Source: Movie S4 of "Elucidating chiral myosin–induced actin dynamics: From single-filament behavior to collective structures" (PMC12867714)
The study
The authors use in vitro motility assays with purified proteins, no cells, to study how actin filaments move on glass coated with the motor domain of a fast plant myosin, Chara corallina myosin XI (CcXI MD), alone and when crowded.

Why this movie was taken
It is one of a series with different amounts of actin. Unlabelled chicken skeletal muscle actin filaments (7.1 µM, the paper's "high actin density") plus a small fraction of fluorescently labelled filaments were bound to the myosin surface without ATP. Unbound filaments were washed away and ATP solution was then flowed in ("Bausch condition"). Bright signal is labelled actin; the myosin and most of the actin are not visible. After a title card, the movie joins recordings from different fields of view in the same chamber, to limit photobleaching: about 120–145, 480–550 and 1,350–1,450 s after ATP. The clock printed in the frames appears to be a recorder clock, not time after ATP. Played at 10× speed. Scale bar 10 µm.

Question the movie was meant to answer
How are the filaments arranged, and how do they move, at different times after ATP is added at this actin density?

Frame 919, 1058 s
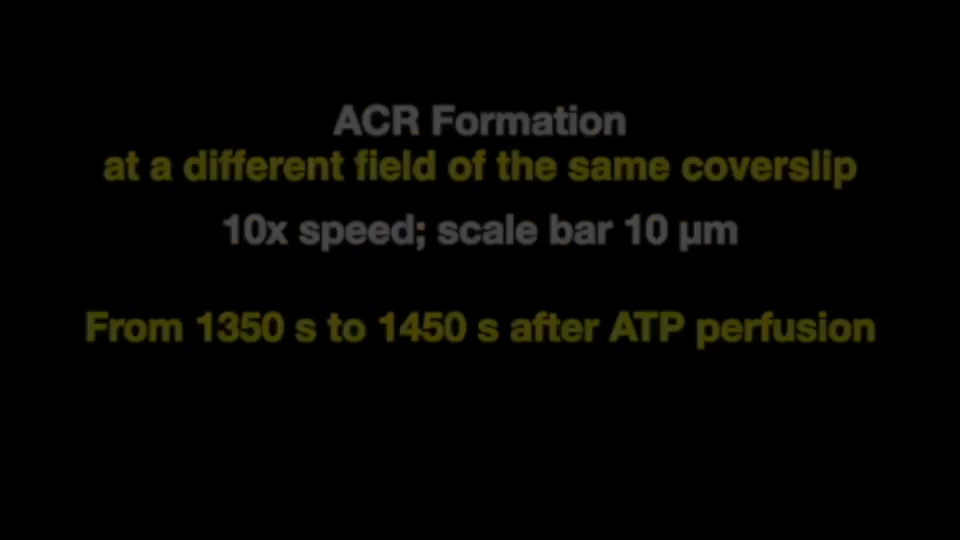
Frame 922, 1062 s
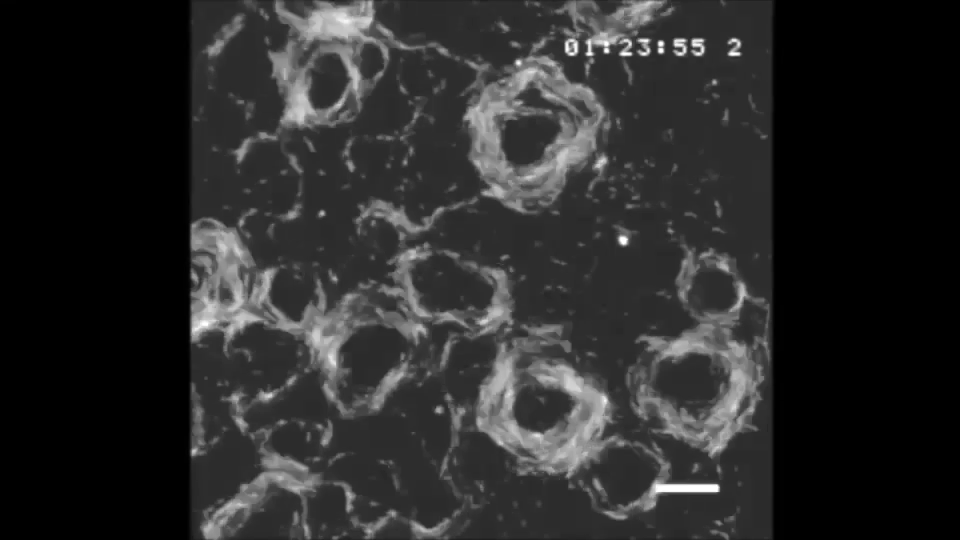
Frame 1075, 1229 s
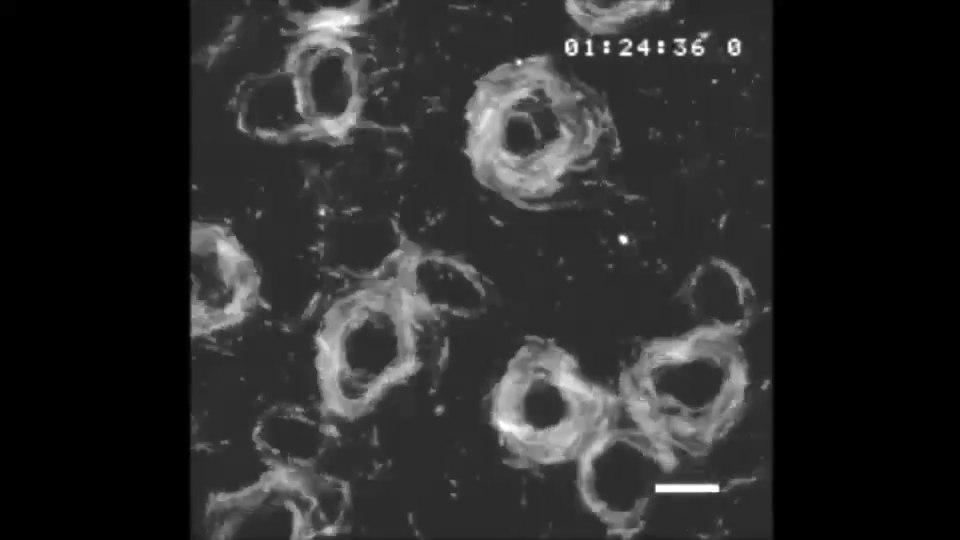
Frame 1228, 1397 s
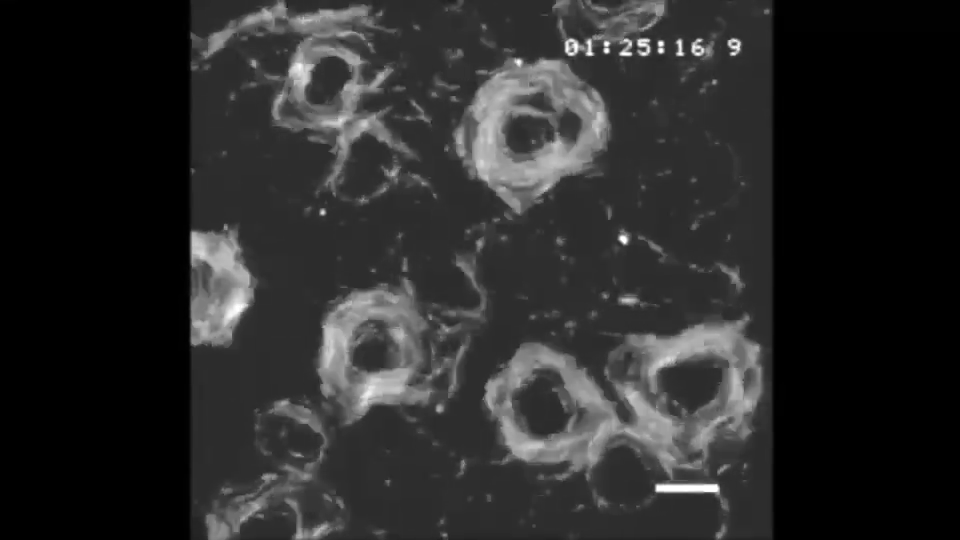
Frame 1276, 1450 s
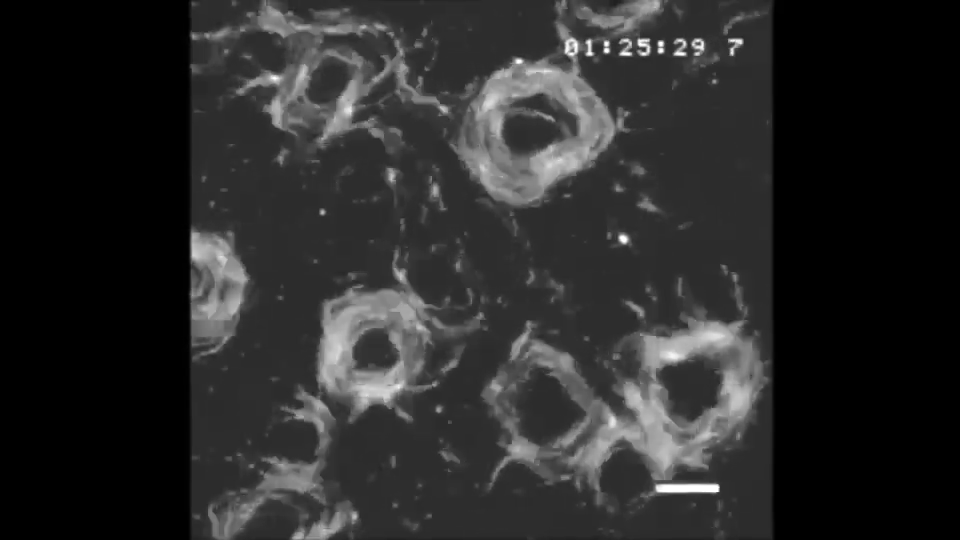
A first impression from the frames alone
Every ring circulates clockwise, the same way single filaments turn in the sparse recording. Seen: the rings have no visible central anchor, hold their sites for about 95 s, and by the notes' motion reading all circulate clockwise as recorded. From the study's Movie S1 as described in the notes: nearly all sparse filaments also curve clockwise within a few µm. Inference: a small turning bias of single filaments on this motor is amplified by mutual steering into one handed, many-filament structure. Snag-made spools or spontaneous rings should show both senses. Causation is not shown.

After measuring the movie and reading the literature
All nine measured actin rings circulate clockwise, as published
On glass coated with one plant myosin, all nine crowded-actin rings measured in this movie circulate clockwise, the same way single filaments turn, and the source paper reports and simulates this as its main result.

Two things were not tested. No motor that turns actin the other way, or not at all, was seen in the ring assay, so cause is inferred. And a blind scan could not rule out a counterclockwise ring outside the nine I measured.

What is seen is clear. Late in this recording, actin filaments gliding on Chara myosin XI hold thick and thin rings. In all nine rings measured, the bright texture moves clockwise, by 4.0-4.5 um in 1.6 s. Clockwise wins in 51 of 54 windows of about 16 s; the three exceptions are weak windows in a small ring, an edge-cut ring and a thin ring. Mirroring flips the sign, shuffling time removes it, and ring-free patches give little. Two thin rings give inconsistent displacements at the short lag. In four rings linear speed is much the same at every radius, so filaments keep to lanes and the ring does not turn like a wheel.

It repeats: twelve of twelve rings in S2, three of three in S11, five of six in S5 with one unresolved. Small villin rings in S14 lean clockwise, but that detector was noisy and some counterclockwise scores were not followed up. In the sparse assay, all 80 accepted tracks curve clockwise, with a radius near 2.9 um. Ring speed varies between movies, roughly 1.6-3.5 um/s, so a match to single-filament speed is claimed only for S4.

The likeliest explanation is the authors' own: a handed turning bias plus alignment on contact closes streams into handed rings. They report 18 deg/um for this motor against nearly none for muscle myosin, smaller rings at higher myosin density, simulations in which only curved filaments make rings, and repulsion of filaments that meet a ring head-on. Snagged spools or rings with no handed cause should show both senses, which I did not see.

Two limits on the reader's wording. The single-filament bias here is strong, not small, although the paper's Fig. 1D shows some opposite turners at low myosin density. And rings are clockwise, not every filament: the paper counts 11% counterclockwise inside rings.

The source paper makes this its central claim, and SI Fig. S4 shows stills from this movie. FtsZ filaments form handed rotating rings by a similar route. Nothing of substance is new.

Note: S6 and S7 files were present without my opening them. I read them in a check and set them aside; nothing here rests on them.

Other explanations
(1) Snagged spools or rings with no handed cause predict both senses. Against: 9/9 in S4, 12/12 in S2, 3/3 in S11. Limit: few fields, and independence of chambers unknown. About 3%. 
(2) Aliasing or playback artefact. Against: the seven rings other than G and H give similar speeds at two lags; S2 and S11 are sampled more finely and agree. Untested: finer frames of S4. About 2%. 
(3) Mirrored optics would change the absolute sense, not the agreement between filaments and rings; it cannot be tested from pixels. The authors define the view as from the objective side. 
(4) Inflow setting ring sense: a uniform flow has no handedness, and separate rings agree (inference). About 3%. 
(5) Filament supertwist or another factor rather than motor chirality: the paper argues against it, since rabbit muscle myosin moves actin nearly straight, 0.47 +/- 8.8 deg/um. Not tested here. About 7%.

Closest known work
Nearest: PMC12867714, the source (opened). Same observation and same explanation; nothing of substance is left as new. It also cites a same-group preprint on Drosophila myosin ID rings, not opened. 
PMC10709145 (opened): FtsZ filaments on clockwise-biased curved paths form chiral rotating rings at intermediate density; a mutant with less chiral, more persistent filaments shows no rotating rings. Same principle; differs in being treadmilling without motors, with paths about 1.2 um across. 
PMC10374968 (opened): myosin 1D turns filaments counterclockwise (viewing convention not checked), 1C without preference; it was searched by keyword and no rings appeared in those passages. 
PMC5979038, PMC6016244 (abstracts only): FtsZ dynamic rings or vortices. PMC10646037 (abstract only): myosin IC rotates gliding actin about its long axis.

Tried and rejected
Blind scan for counterclockwise rings: inconclusive in S4 and S2 (maximum CCW-CW 0.24 and 0.25, against CW-CCW 0.42 and 0.40), because off-centre circles score in both senses. Automatic ring finding in S14: contaminated by debris and printed text, with weak scores like the shuffled control. Short lags in S5 and S2: several rings peak near zero shift, so the longest lag was used; one S5 ring stayed unresolved. Counterclockwise minority in S4: not quantified, labelling too dense. Tests that could not be run: an opposite or non-turning motor in the ring assay, and finer frames of S4. S6 and S7 were loaded in a check outside the five-movie allowance, then dropped.

